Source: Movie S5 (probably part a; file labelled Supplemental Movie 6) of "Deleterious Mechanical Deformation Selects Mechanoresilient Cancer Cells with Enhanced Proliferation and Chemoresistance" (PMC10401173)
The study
The authors force suspended cancer cells through capillary-sized constrictions in microfluidic devices, and study what distinguishes cells that survive from cells that die, including the proteins of the nuclear lamina, lamin A/C and lamin B1.

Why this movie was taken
To follow a lamin in the nucleus of a living cell during squeezing. A human MCF7 breast cancer cell was transfected with mCerulean-lamin B1 and mCherry-lamin A/C. One panel, one colour: green is most likely lamin B1, but no label confirms this and it could be lamin A/C. Dashed grey lines outline the channel, which has a 5 µm constriction and a 2 µm wide opening (the narrowest point, at right). The rest of the cell is not marked. Frame interval and scale bar are not given.

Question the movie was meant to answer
How do the shape, continuity and brightness of the labelled nuclear lamina behave as the cell is squeezed through the channel?

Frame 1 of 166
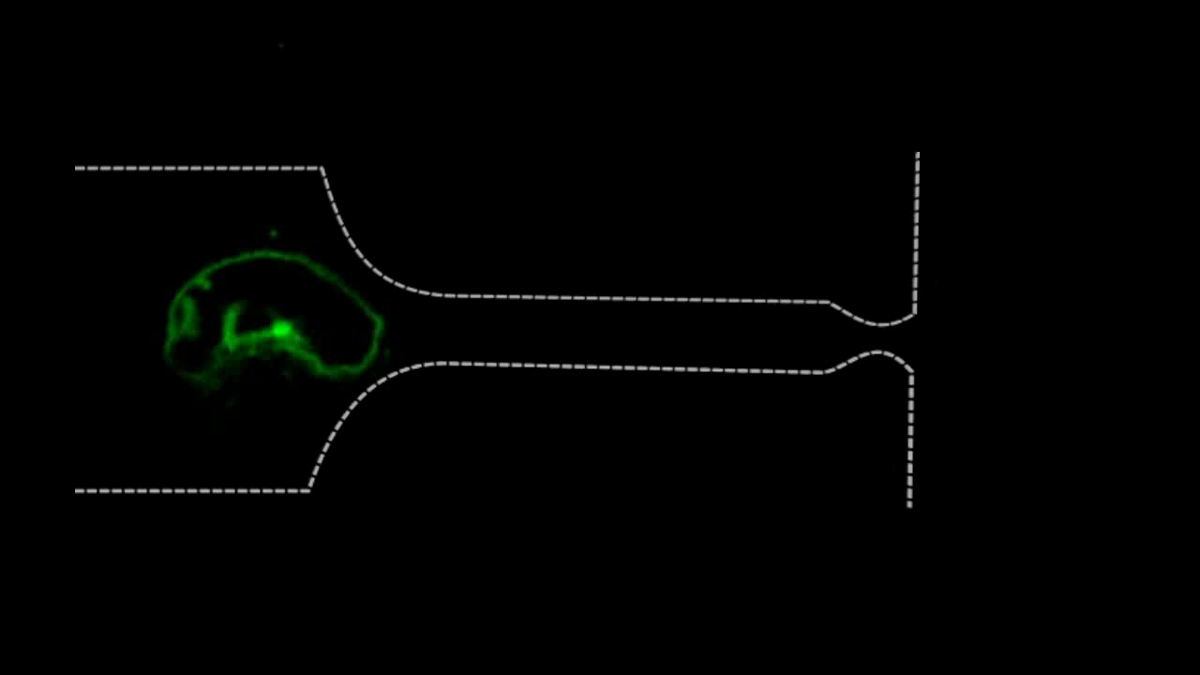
The nuclear lamina is a thin protein meshwork lining the inner nuclear membrane, and here it is about to be tested as the load-bearing shell of a cancer cell nucleus forced through a gap smaller than itself. From other work, lamin A/C supplies the strain stiffening at large extension (PMC13640706), while lamin B1 stays tied to the membrane by its farnesyl tail and helps keep the envelope intact. The lamin shown here is lamin B1: a companion recording follows this same nucleus with mCherry-lamin A/C, whose signal also fills the interior, whereas this one is confined to the rim and its folds. Where B-type lamin thins or parts, the envelope can bleb or rupture, so gaps in the rim would be informative.

The nucleus still lies in the wide entrance, nearly twice as broad as the 5 µm channel, so it must elongate to enter. Its leading end already tapers toward the funnel, perhaps an early response to flow or to cytoplasm entering ahead of it, though the cell's edge is unlabelled. The lamina forms a thin, mostly continuous rim around a dark interior, with one side indented and bright folds and a dense spot along it. These are probably invaginations or overlapping lamina, which could supply slack surface for stretching. The rim is fainter at the rear underside, which could mean sparse lamin or envelope tilting out of focus. The nucleus is therefore irregular before confinement, and later folds or gaps must be judged against this.

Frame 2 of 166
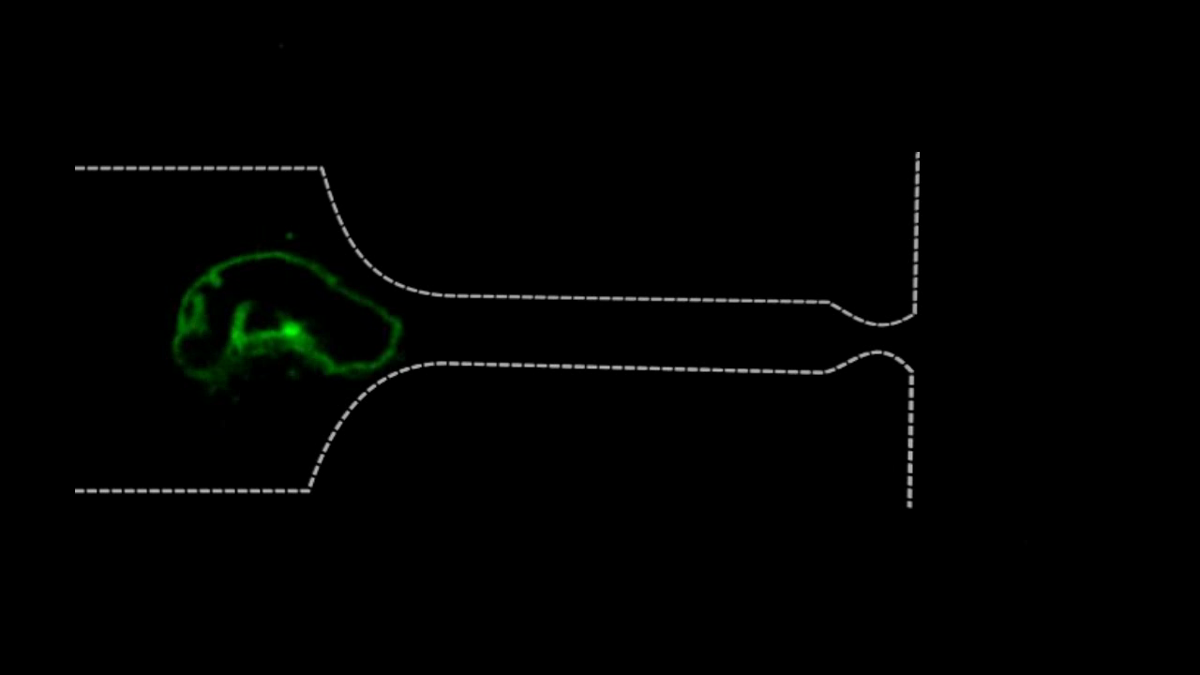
The nucleus is beginning to deform from its front as it moves into the funnel. Its leading tip advances roughly twice as far as its rear, by a little over 1 µm judged against the 5 µm channel. The dense lamin spot moves with the rear, so nearly all the lengthening lies ahead of it, and the rear half is carried along almost unchanged.

The front is also narrowing into a blunt nose. The flank behind the tip, smoothly convex before, is now straighter, with a slight shoulder. That flank does not yet reach the outlined wall, so the load probably passes through unlabelled cytoplasm and cortex squeezed between them, although slight rotation could contribute.

The lamina still bounds the nose continuously and has not clearly dimmed, and the internal folds persist. The front has therefore reshaped without visible rupture or obvious unfolding. This early strain is probably met by bending and small stretching of the meshwork, with the folded reserve still largely unused.

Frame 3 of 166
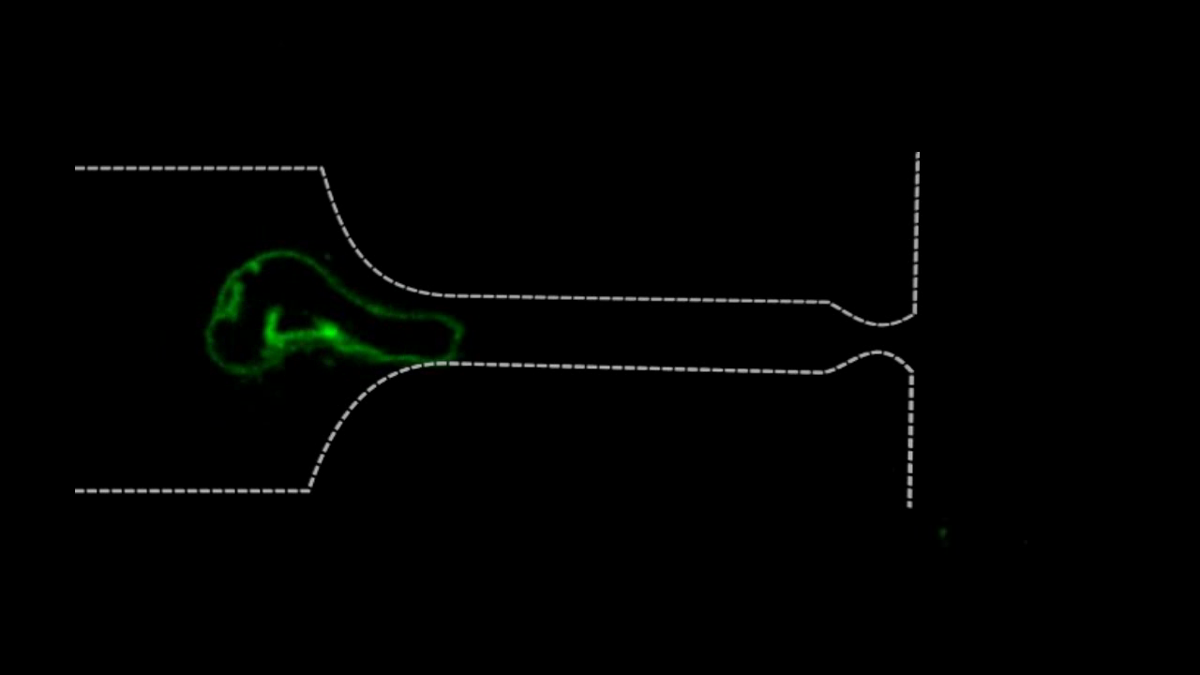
The nucleus has committed its front to the constriction and now works as two parts: a narrow nose in the channel mouth and a broad rear body still in the funnel. The tip advances about 4.5 µm while the rear follows by half that, so the nucleus lengthens by roughly 2 µm, again mostly ahead of the dense lamin spot. The upper flank has turned from nearly straight to concave. The nose is only about 3.5 µm wide and hugs the lower wall, leaving a gap above that is probably filled by unlabelled cytoplasm transmitting the squeeze.

The lamina remains continuous around the nose without obvious bleb or gap. Beneath it, the kinked lower flank has been drawn into a straight, tapering line, suggesting that slack there is starting to be taken up, while the rear folds persist. The rear underside rim is now clearer, so its earlier faintness was more likely focus or tilt than missing lamin.

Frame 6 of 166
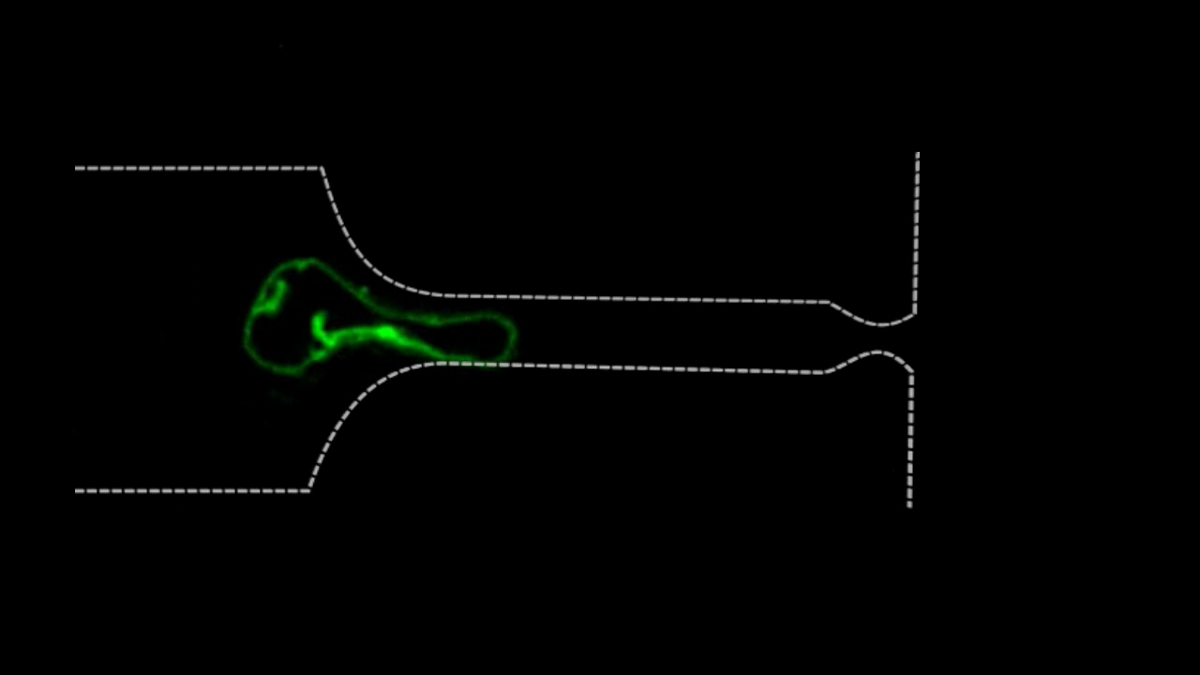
The nucleus is becoming a dumbbell, with a rounded front lobe inside the channel and a broad rear lobe in the funnel, joined by a thinning neck. It lengthens by only about 1 µm, and the strain has moved backward. The dense lamin spot now travels about 4 µm with the tip while the rear covers just under 3 µm, so stretching lies behind the spot. Advance per frame has slowed to about a third of the previous step, probably because the bulky rear now resists entry.

At the spot, the upper rim and lower lamin band have closed from roughly 3.5 to 1.5 µm. Neither touches the wall, so surrounding cytoplasm and cortex probably pinch the neck. The lower band arches inward and stays thick and bright, which weakens my suggestion that its slack was being used; the lamina is probably buckling there. The front rim remains continuous, without a clear bleb. A lamin-positive speck on the upper flank was separate earlier, so it is probably not a herniation.

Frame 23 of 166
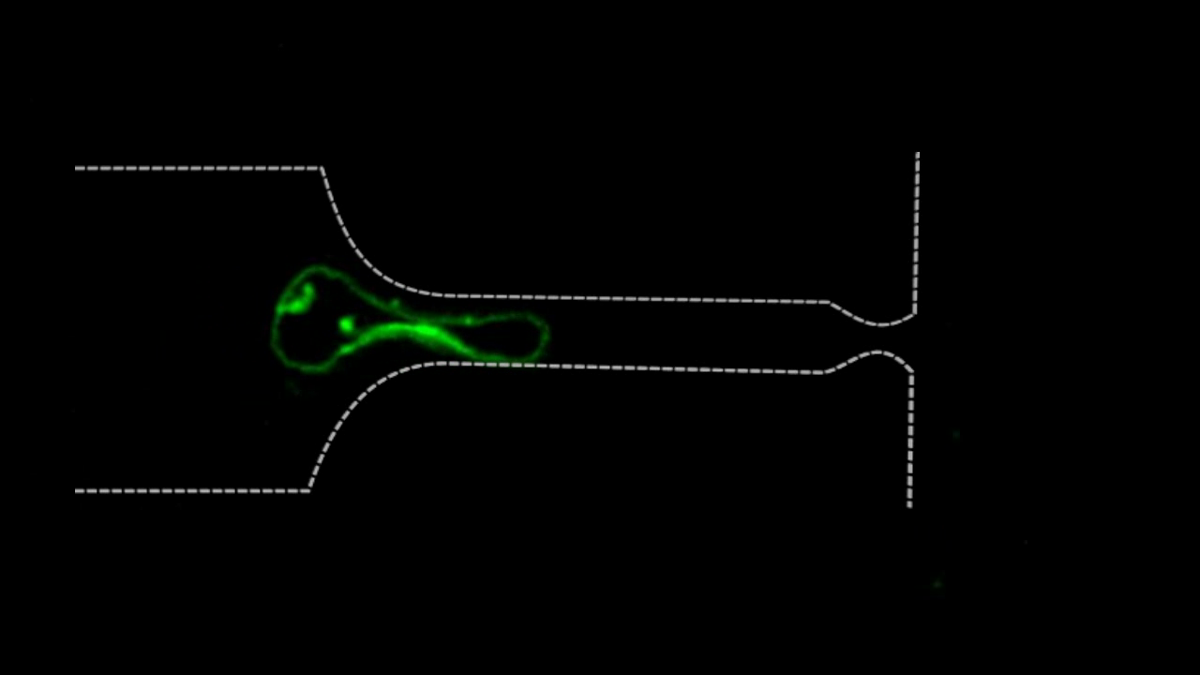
The nucleus has passed from fast entry to slow creep: over 17 frames its tip gains only about 2.3 µm and its rear about 2 µm, roughly a tenth of the earlier speed per frame. The creep is somewhat uneven and does not clearly keep slowing. Total length hardly changes, so it now moves almost as one body. Probably the driving pressure is nearly balanced by the rear lobe, which must be squeezed to follow; that lobe has narrowed from about 8.5 to 7.8 µm. Wall friction or a slow viscous response of chromatin could also contribute.

The lamina rearranges most at the neck. The lower band becomes a smoother arch, its dense spot spreads into a streak, and it nearly meets the upper rim. The internal hook gradually loses its visible link to the band and ends as an isolated dot, which suggests the fold is being drawn out, or tilting so that this optical section crosses only part of it. The outer rim remains continuous, with no bleb or clear dimming.

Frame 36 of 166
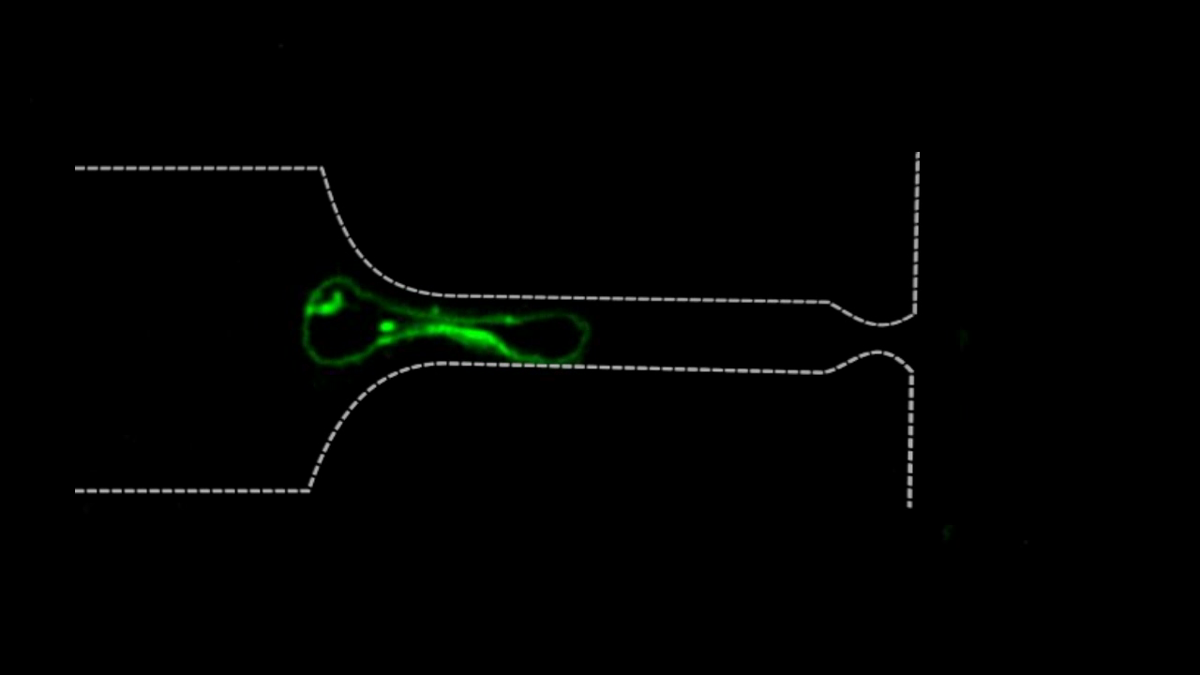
The nucleus creeps faster: over 13 frames its tip advances about 3 µm and its rear 2.3 µm, at a fairly steady pace nearly twice the previous per-frame average. The likely reason is that the rear lobe is yielding to the funnel, narrowing from about 7.8 to 6.6 µm and so resisting entry less.

Strain now lies in that lobe. The isolated lamin dot, neck and front lobe move together with little change in shape, while the hooked fold stays with the rear pole, so nearly all of the 0.7 µm lengthening falls between them. The lobe's cross-section shrinks more than this stretch repays, so its contents probably shift out of plane or forward, or the nucleus loses water.

The dot draws closer to the lower lamin band as the neck tapers farther back, fitting a fold gathered by the squeeze. The rim remains continuous, without a bleb, but its leading cap starts to fade, from about nine tenths to about three quarters as bright as the rear cap. Lamin A/C in the companion recording weakens at the same cap. In pipette aspiration, lamin B dilutes at the leading tip of an entering nucleus (PMC8928808), so local stretching is plausible, though the cap may also be tilting out of focus.

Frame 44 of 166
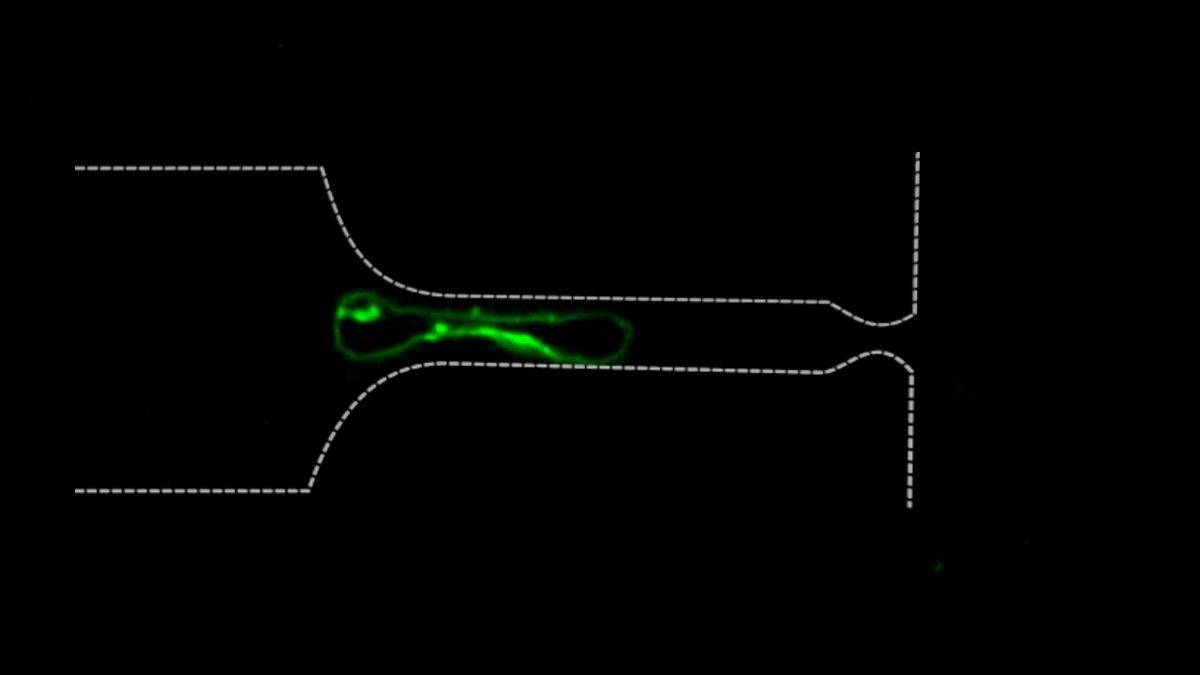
The nucleus enters in a burst and then nearly stalls, so its creep is uneven. Its tip gains about 3.1 µm and its rear 2.3 µm, but most of this comes in the first three frames, and the tip barely moves in the last few. The rear lobe narrows from about 6.6 to 5.1 µm, mostly during the burst, as expected if its yielding lets the nucleus slip inward. The stall comes although that lobe is now barely wider than the channel, so its width alone cannot set the pace, as I had implied. Unlabelled cytoplasm behind the nucleus, wall friction or falling pressure may also hold it back.

The lamin dot slides nearly 1 µm forward relative to the neck and settles against the lower band, which supports a fold being gathered by the squeeze. The hooked fold flattens into a short bar as the rear lobe elongates, more likely compressed than unfolded. The rim stays continuous, without a bleb. Its leading cap keeps fading, to between half and two thirds of the rear cap, in both lamins, while the rear holds its brightness, so bleaching is not the cause.

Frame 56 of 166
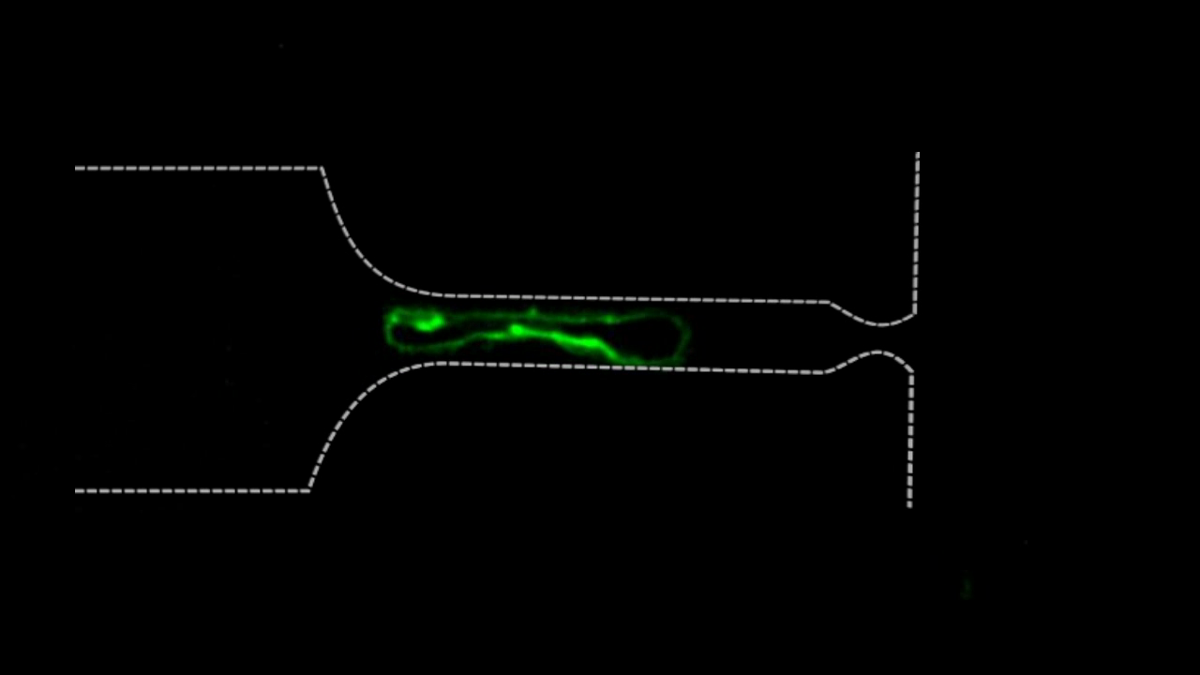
The nucleus creeps, then slips again: its tip gains about 1.6 µm over ten frames and another 2.6 µm in the last two, with the rear close behind. During the slip the rear lobe narrows abruptly to about 3.4 µm, so entry and rear yielding remain coupled, although which drives the other is unclear. Because that lobe is now thinner than the gap around it, unlabelled cytoplasm and cortex probably transmit the squeeze.

The two sides of the lamina move differently. The lamin dot slides about 1.2 µm forward toward the speck on the upper rim, mostly during the slip, as the rear lower flank straightens and lengthens, and still lies just over 1 µm behind it. The bright band ahead shortens slightly and the dot now merges with its end. Slack is therefore probably drawn out behind and gathered ahead, though slight rotation could contribute. The dumbbell is flattening into a rod. The rim shows no clear gap or bleb, but its leading cap is now only about half as bright as the rear cap.

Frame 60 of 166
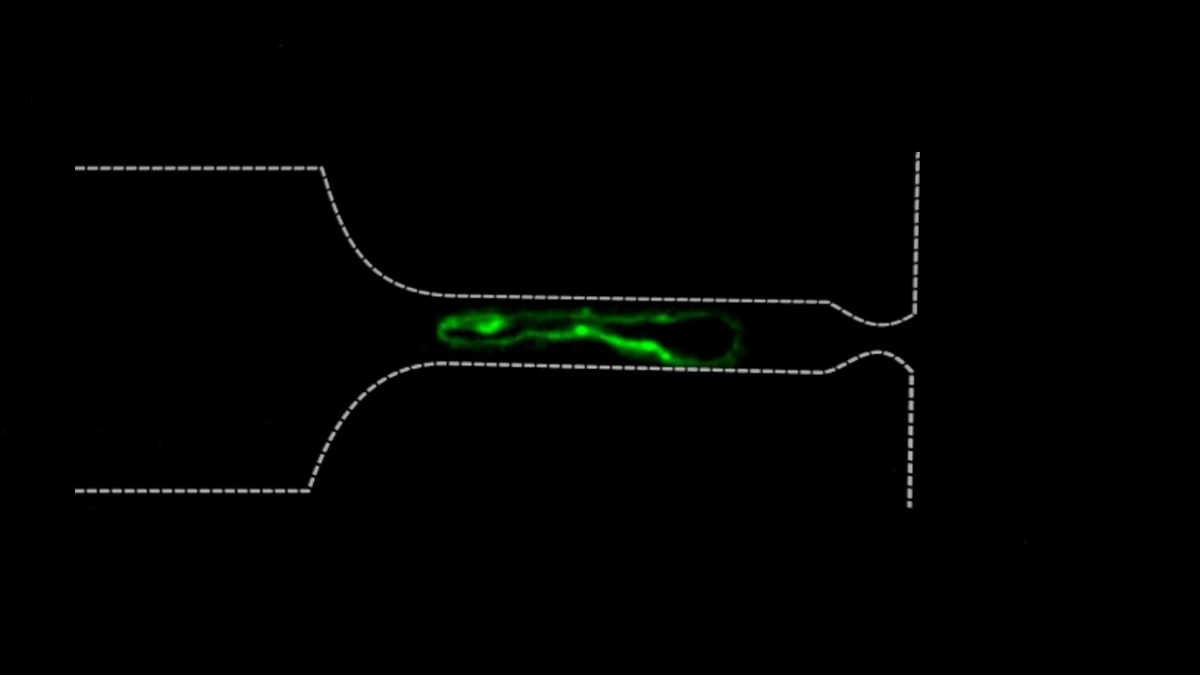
The nucleus is now almost wholly inside the straight channel, and it travels as a rod instead of stretching its way in. Tip and rear each advance about 3.7 µm, leaving the length unchanged. The pace, roughly 1 µm per frame, is several times that of the earlier creep, which suggests that deforming the bulky rear was a large part of the resistance, though driving pressure may also have risen.

Inside this constant length, the lamina keeps rearranging. The rear lobe narrows further, to about 2.7 µm. The lamin dot and rear folded bar shift together nearly 0.9 µm forward relative to the upper-rim speck, lengthening the flank behind the dot, which still lies just behind the speck. Ahead, the bright band shortens and looks more kinked, supporting gathered slack, although rotation could also shift the section. The front rim is faint and grainy, about a third as bright as the rear cap, where the overlapping bar probably adds signal. Small gaps at the front cannot be excluded, but no bleb protrudes.

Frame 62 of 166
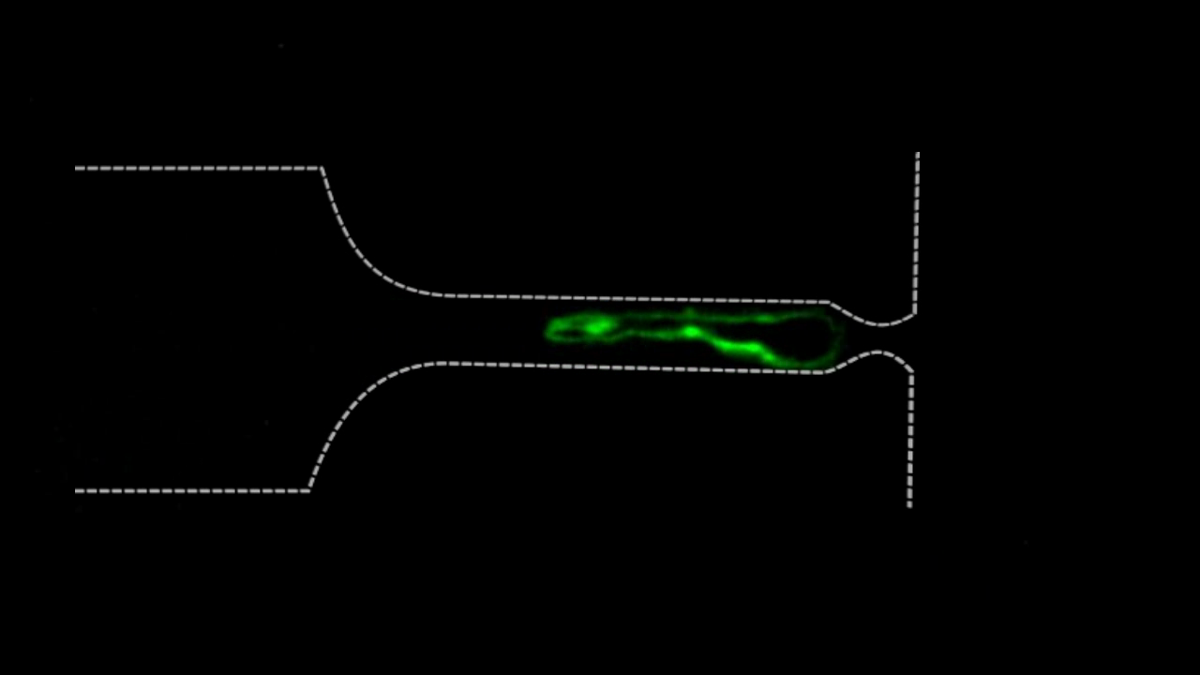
The nucleus, now fully in the straight channel, is swept along almost as a plug. It covers about 7.5 µm in two frames, nearly four times the recent pace, with little change in length. This supports the idea that resistance was concentrated at entry: with the rear lobe through the mouth, mainly drag and wall friction oppose the driving pressure. The unlabelled rear cytoplasm may also have slipped in, and a rise in pressure remains possible.

Small internal adjustments continue. The lamin dot gains roughly 0.4 µm on the upper-rim speck and is now level with it, while the thick band ahead becomes shorter and more step-like. Gathered slack therefore persists rather than springing back, although slight rotation could contribute.

The blunt front lobe, still over 4 µm wide, has just reached the taper before the 2 µm opening, a far more severe test. Its rim is faint but traceable, without a bleb.

